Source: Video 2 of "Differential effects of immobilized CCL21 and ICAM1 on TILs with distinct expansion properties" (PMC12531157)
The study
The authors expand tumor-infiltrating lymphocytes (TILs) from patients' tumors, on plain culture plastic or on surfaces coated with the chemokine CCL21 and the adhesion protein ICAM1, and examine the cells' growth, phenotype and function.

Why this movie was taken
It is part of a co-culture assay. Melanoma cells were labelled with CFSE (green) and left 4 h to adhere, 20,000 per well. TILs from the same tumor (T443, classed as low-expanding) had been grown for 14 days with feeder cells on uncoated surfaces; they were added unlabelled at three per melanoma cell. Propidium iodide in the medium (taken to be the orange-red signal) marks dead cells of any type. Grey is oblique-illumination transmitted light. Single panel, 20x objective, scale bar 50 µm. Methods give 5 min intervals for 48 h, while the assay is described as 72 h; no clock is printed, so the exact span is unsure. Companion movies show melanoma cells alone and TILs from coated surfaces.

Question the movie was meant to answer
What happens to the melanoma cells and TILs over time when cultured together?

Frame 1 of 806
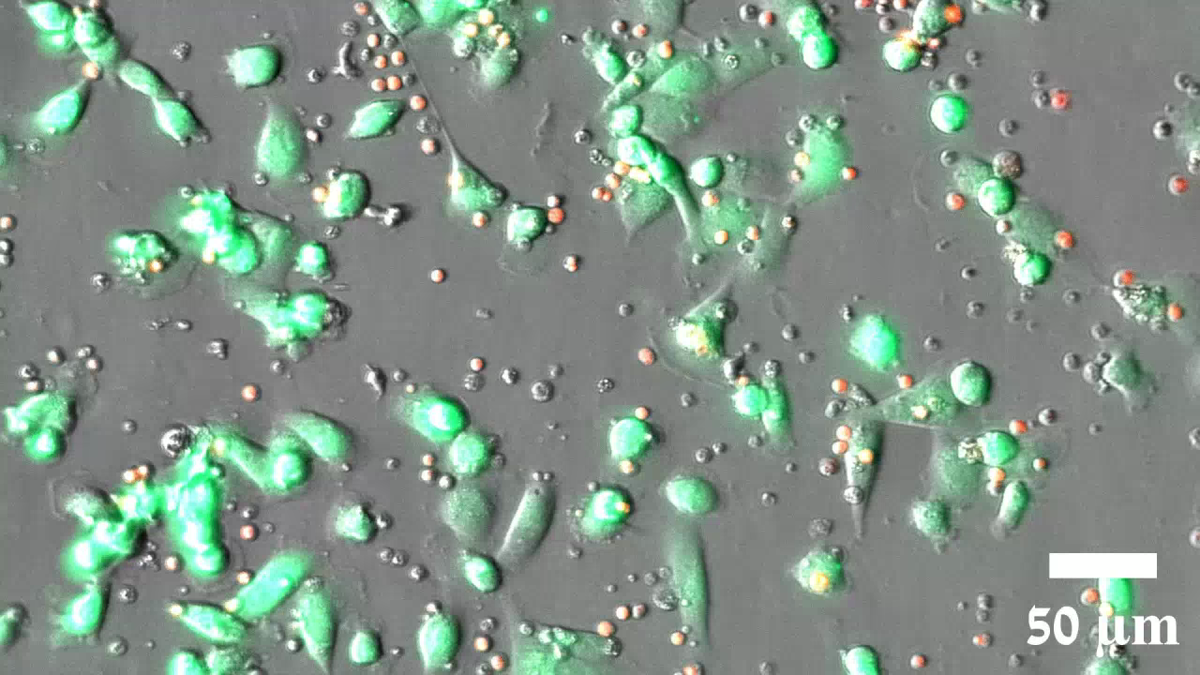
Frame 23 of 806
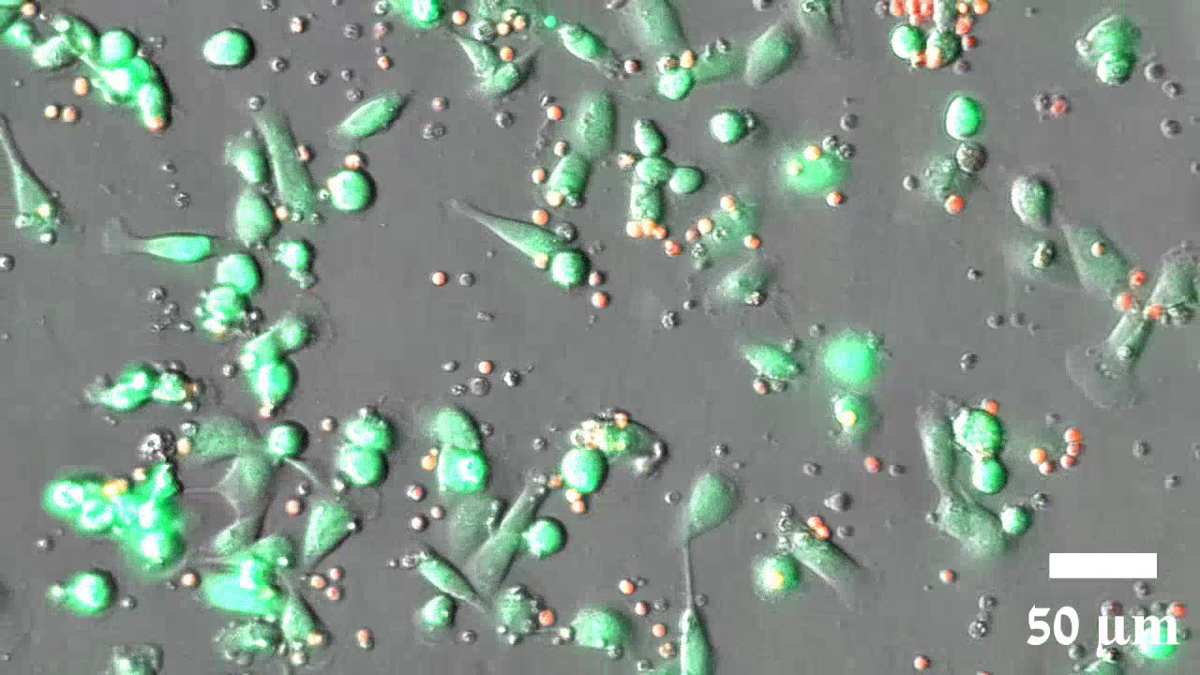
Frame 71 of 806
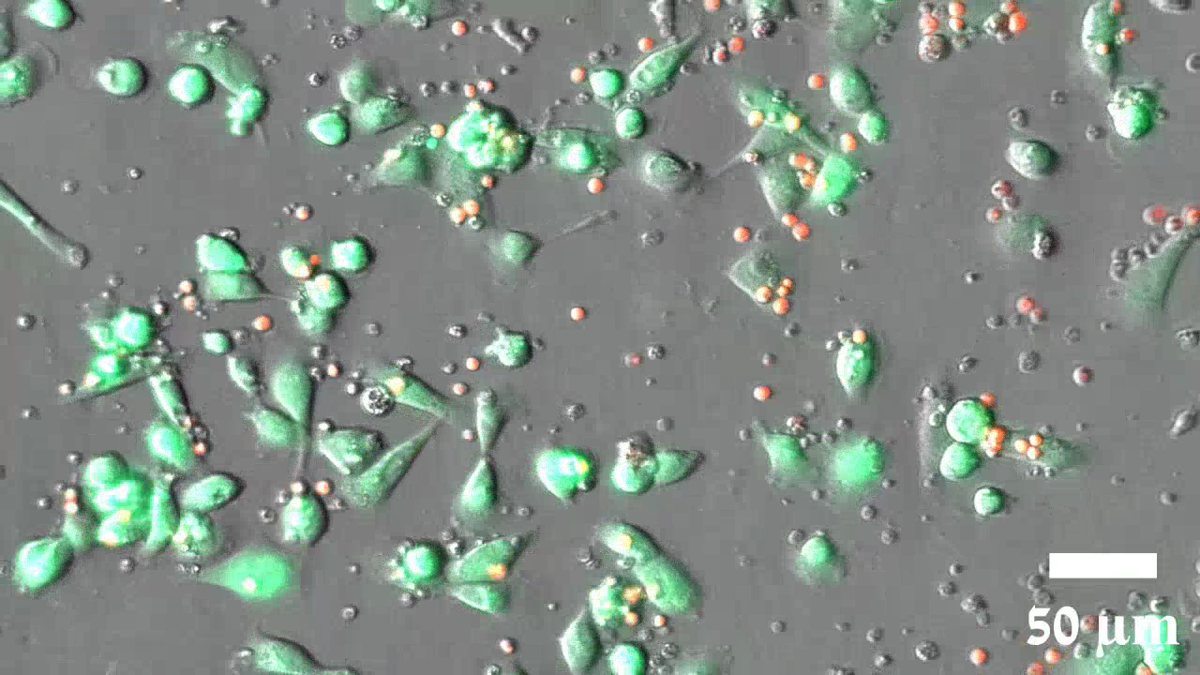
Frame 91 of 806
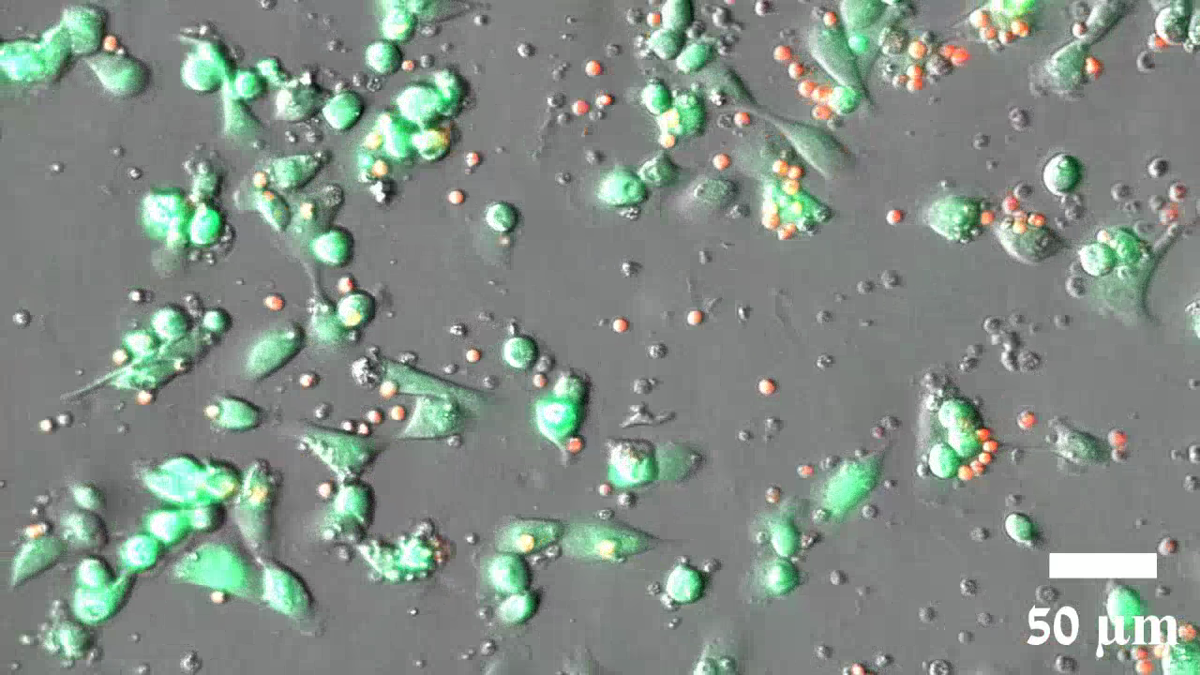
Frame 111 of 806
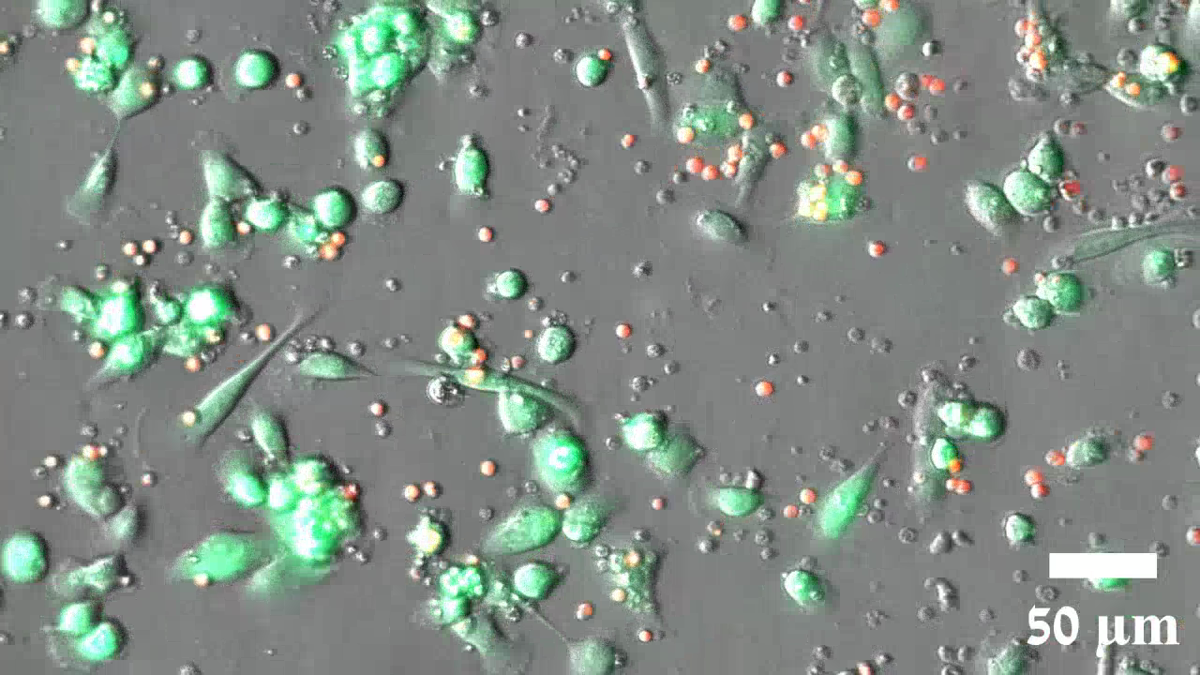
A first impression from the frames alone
Melanoma cells appear to sweep the dish clear of small cells and carry them as coats. Open ground starts strewn with small cells, both propidium iodide-positive and negative, and holds visibly fewer at the end, while clusters carry small-cell heaps. Transport is seen repeatedly. Melanoma cells are known from other work to be capable of engulfing dead cells, but internalisation is not shown here. A sweeping tumour cell could hide effector TILs, inflate apparent TIL-target contact and put dead-cell dye over living targets. Drift out of view, lysis of small cells and stain loss are alternatives.

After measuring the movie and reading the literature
Crawling melanoma cells displace loose small cells
In one field of melanoma cells with patient lymphocytes, spots crossed by a crawling tumour cell or cluster lost their small cell more often than uncrossed spots (106 of 188 still occupied, against 156 of 184), but most stayed occupied, tumour cells did not gain a growing coat, and eating was not shown.

First, what is missing or went against the idea. Uptake cannot be tested in these flat overlays. Carriage of unlabelled cells was not counted. The PI+ load on melanoma does not rise steadily as ground empties: 47 spots per frame at the start, 65 in the middle, 40 at the end. Movie 3 loses small cells too (peak 291 to 180) while melanoma cover falls from 0.27 to 0.12 of the field.

The thinning itself is real in Movie 2. Free small objects rise from 91 to 112 per frame, then fall to 55; free PI+ spots go 15, 25, 9. Marks on the plastic stay put, so the stage did not drift. PI-negative counts carry a false floor: TIL-free Movie 1 gives 39-62.

Does crossing by melanoma displace small cells? My first test exaggerated the answer because of how sites and controls were chosen. A fairer one starts every cell at the same track age, without requiring later survival, and compares neighbours. Up to 5 h later, a small cell was still within 12 px at 106 of 188 crossed sites and 156 of 184 uncrossed sites (difference CI -0.38 to -0.19). Within 25 px it was 137 of 188 against 166 of 184. Movie 3 agrees but more weakly (542/679 vs 641/677 at 12 px). Dead PI+ cells alone show it in Movie 2 at 12 px (25/44 vs 35/42); at 25 px over all lags they do not (37/55 vs 42/51), nor in Movie 3 (117/123 vs 114/121, up to 5 h). Crossing therefore moves a minority of cells, often a short way.

I looked at all 18 emptied PI+ sites in Movie 2: 7 show a body stuck to, dragged by or joined to a melanoma cell or cluster; 6 show it pushed or drifting free; 5 are unclear. Separately, a body fixed for over 350 frames is picked up at 755 and left, apparently intact, by 765, after looking internal at 759-761.

Seen: displacement and some carriage, in one field. Untested: adhesion, selectivity, live-TIL behaviour, engulfment. I put displacement on crossing at 85%, but main cause of clearing at 30%.

The paper treats these movies only as killing assays; Supplementary Figure 5 could not be opened. The nearest paper opened, PMC8325834, reports melanoma cells engulfing leukocytes. What may be new is sweeping and release, with modest value as a warning about reading dye over a target as target death.

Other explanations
1) Lysis, disintegration or stain loss. For: free counts fall in Video3 with little melanoma left (small objects 291 to 180 from peak, free PI+ 74 to 24); tracks also end in open ground at 1.28 and 1.41 per 100 object-frames in the two movies (includes dropouts and live movement). Against as sole cause: crossed sites lose more. About 50% as the larger contributor. 2) Drift or rolling. For: mean PI+ track velocity 0.067 and 0.043 px/frame right and down; 6 of 18 emptied PI+ sites lost a body that stayed free, some with no clear contact. Against: uncrossed controls drift too; only 19 of 308 ended small-cell tracks (5 of 68 PI+) ended at the edge. About 15%. 3) Live TILs leaving or boarding. For: most tested cells are PI-negative. Against: the PI+ subset shows the effect at 12 px, less firmly at 25 px. Untested; may explain part. 4) Engulfment. For: dye-positive bodies lie within outlines; melanoma lines can engulf dead cells. Against: the body that looked internal at 759-761 was released; 2D overlays cannot place it. 5) Segmentation: the mask contains small-cell clusters, and false objects inflate occupancy in both arms.

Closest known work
Nearest opened: PMC8325834 (passages). Adherent hosts including melanoma line ICNI engulf human leukocytes, dead ones more readily; ICNI rate 1.6% with heated leukocytes. Same: melanoma host, blood leukocytes, dead cells on an adherent layer. Differs: end-point counts of internalised cells. PMC10453162 (passages): melanoma lines engulf dead melanoma cells, adherent mean 7.5%, fixed at 5 h, non-engulfed cells washed off; homotypic. PMC9632905 and PMC6695441 seen in a listing only. Left as new, at most: measured displacement of loose small cells on crossing, and reversible carriage without shown uptake. Three searches only, none aimed at mechanical sweeping.

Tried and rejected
Superseded as biased: the site test of checks (contact-ended tracks, controls sampled inside surviving tracks, independent-site Fisher test). Even there, control occupancy at lags of 6-15 h (36-90 two-frame steps) was 1/5 against 10/26 crossed, and the Movie 2 PI+ result was 10/21 vs 14/21, p=0.35; Video3 PI+ 29/45 vs 32/45, p=0.65. Replaced by a check. Rejected: contact hazard ratio 5.8-9.2, since a covered cell ends its track trivially. Rejected: stage drift and splices; engulfment in 757-761; absolute PI-negative counts. First segmentation replaced. A check returned nothing and was rerun.

